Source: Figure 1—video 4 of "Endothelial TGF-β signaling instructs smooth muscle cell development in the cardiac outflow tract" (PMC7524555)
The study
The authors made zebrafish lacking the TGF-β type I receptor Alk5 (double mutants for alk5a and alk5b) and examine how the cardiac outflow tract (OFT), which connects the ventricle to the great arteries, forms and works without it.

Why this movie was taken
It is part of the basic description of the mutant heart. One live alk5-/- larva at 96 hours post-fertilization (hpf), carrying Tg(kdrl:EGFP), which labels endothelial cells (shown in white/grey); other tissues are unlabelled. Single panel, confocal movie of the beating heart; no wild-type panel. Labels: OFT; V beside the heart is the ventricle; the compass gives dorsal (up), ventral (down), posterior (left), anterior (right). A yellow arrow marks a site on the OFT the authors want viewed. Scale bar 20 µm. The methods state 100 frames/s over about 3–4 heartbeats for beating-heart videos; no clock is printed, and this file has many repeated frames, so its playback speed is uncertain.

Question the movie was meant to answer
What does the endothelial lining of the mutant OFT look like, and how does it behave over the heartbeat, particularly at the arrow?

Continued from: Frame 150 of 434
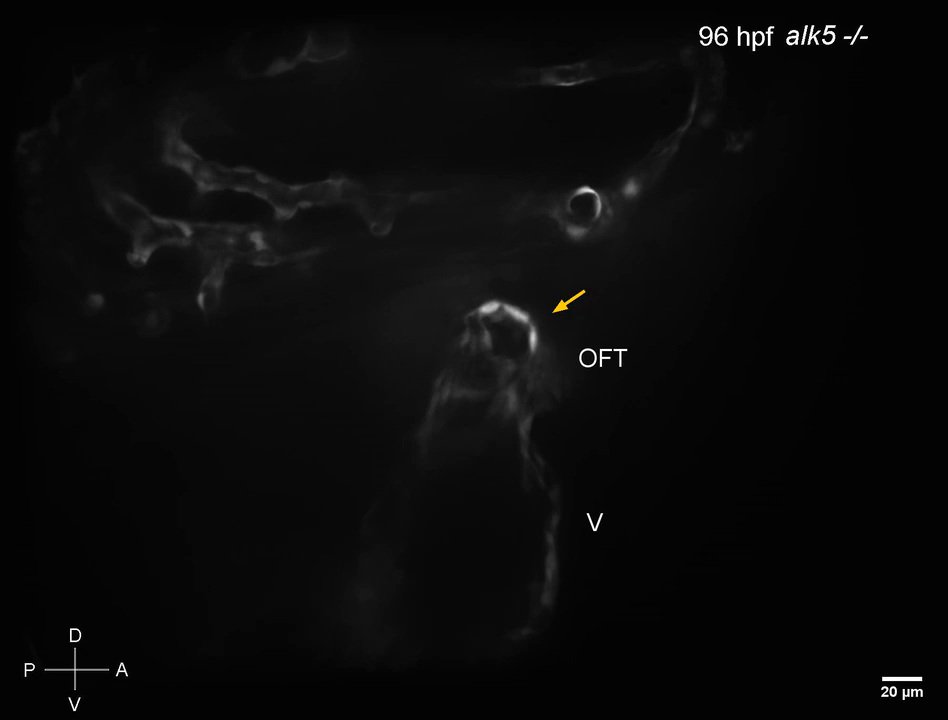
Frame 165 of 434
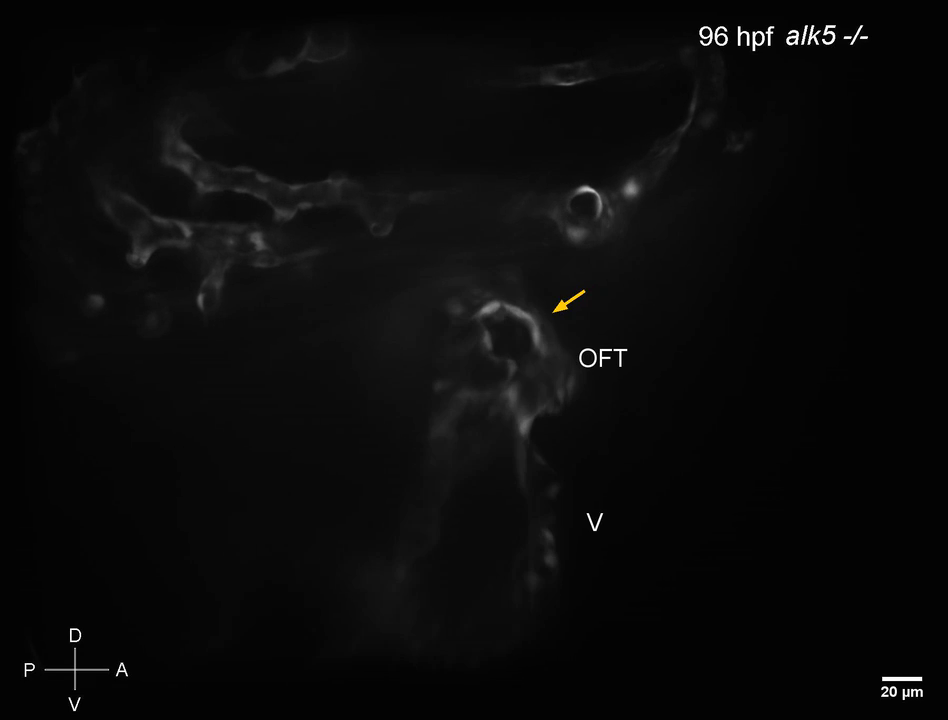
The ventricle has contracted again, and the OFT is near the end of ejection. The posterior endocardium has moved inward, roughly halving the chamber's width to about 50 µm. Anteriorly, a thin inner line has separated from an outer row of beads, which may be endocardium lining recesses between trabeculae. The whole heart is in nearly the same position as in frame 1, so the wall has returned to the same configuration after a whole number of beats, with no sign of lasting deformation.

The anterior bulge has a scalloped endothelial margin and a floor joining the bright corner at the junction, about 5 µm farther out than in frame 150 and nearly 20 µm beyond the ring. The ring's lumen stays near 20 µm but opens ventro-anteriorly toward the bulge, between the arc's end and a hooked posterior limb. The clear margin makes part of the OFT wall likelier than a thin oblique sheet, although continuity is not proven and plane shifts still contribute.

The basal band is present, as expected if valve tissue is closing while the ventricle is still narrow; it therefore marks a closed or closing base rather than a filled ventricle.

At the arrow, the segments merge into a smoother, dimmer, unbroken arc about 2 µm farther out, consistent with stretch, with the faint outer contour running outside it.

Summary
The ventricle ejects blood into the OFT, whose endothelium opens and spreads, then returns to a compact form as the ventricle refills. The movie holds only 29 distinct views, and each advances the heart by about 6/11 of a beat (plus any whole beats missed), so neighbouring views are not consecutive moments. Sorted by phase, the twelve frames read 120, 150, 15, 45, 75, 105, 135, 165 (matching 1), 30, 60, 90. In frames 120, 150 and 15 the ventricle is full, about 90 µm wide, and the base is closed. In 45 the base opens; in 75 and 105 the ventricle contracts to about 45 µm and the OFT ring opens into an arch about 30 µm across. In 135, 165 and 30 the ring and base close again while the ventricle is still narrow; in 60 and 90 it relaxes and refills. A well-sampled 78 hpf mutant movie from the same study follows the same order, which fixes its direction. The pattern recurs after 11 views, so deformation is repeated and reversible. The dorsal arc and the corner at the junction barely move, so there is no clear lengthening of the tube.

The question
The movie answers partly. The mutant OFT lining is uneven: a bright dorsal-anterior arc and thin posterior limb enclose a lumen about 20 µm across, and a fainter, scalloped wall bulges anteriorly and continues outside the arc. At the arrow, the endothelium shows no definite break. It is thick, bright and segmented when unloaded (frames 90, 120) and thinner, smoother and about a third as bright at peak ejection (frame 105). The bulge reaches nearly 20 µm beyond the ring from frame 45 through frame 30 in phase order and collapses in 90 and 120. It starts to return in 150 and 15, before the base opens, so ejection pressure is not its only cause; movement through the focal plane contributes. One plane cannot show whether it joins the main lumen. With no wild type at this age and view, this movie alone cannot attribute size or shape to loss of Alk5. In the study's 78 hpf movies, however, one mutant OFT is nearly twice as wide as one wild type (about 88 versus 48 µm at its widest) and widens proportionally less per beat (about 9% versus 18%), so a dilated OFT is plausible here.

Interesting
1. The bright ring may be only one part, or an infolding, of a wider OFT whose outer wall is the bulge and the faint contour outside the arc. Weak matrix or smooth muscle, or attachments restraining the dorsal arc, could make the section so uneven. The doubled outline is fairly certain; its cause is a guess. Phase-matched volumetric imaging of wild types and mutants, with elastin and smooth-muscle markers, would test it.

2. A band and bright stem cross the base while the ventricle fills, are lost in frames 45 and 75, and begin to return in 135 while the ventricle is still narrow. This is what valve tissue opening at ejection and closing at its end would do, and wild-type larvae have two leaflets by about 86 hpf (PMC11998914). I am moderately sure, because a plane shift could mimic it. A valve reporter plus labelled blood cells would identify it and reveal any backflow.

3. Endothelial segments at the arrow brighten and thicken whenever the OFT recoils, as if the same cells bunch and stretch each beat. If so, they experience large cyclic strain, which could affect their junctions or proliferation. Confidence is moderate, since focus also alters brightness and the arc moves only 2–3 µm. Junction and nuclear reporters, imaged before and after stopping the heart, would measure the strain and detect gaps.

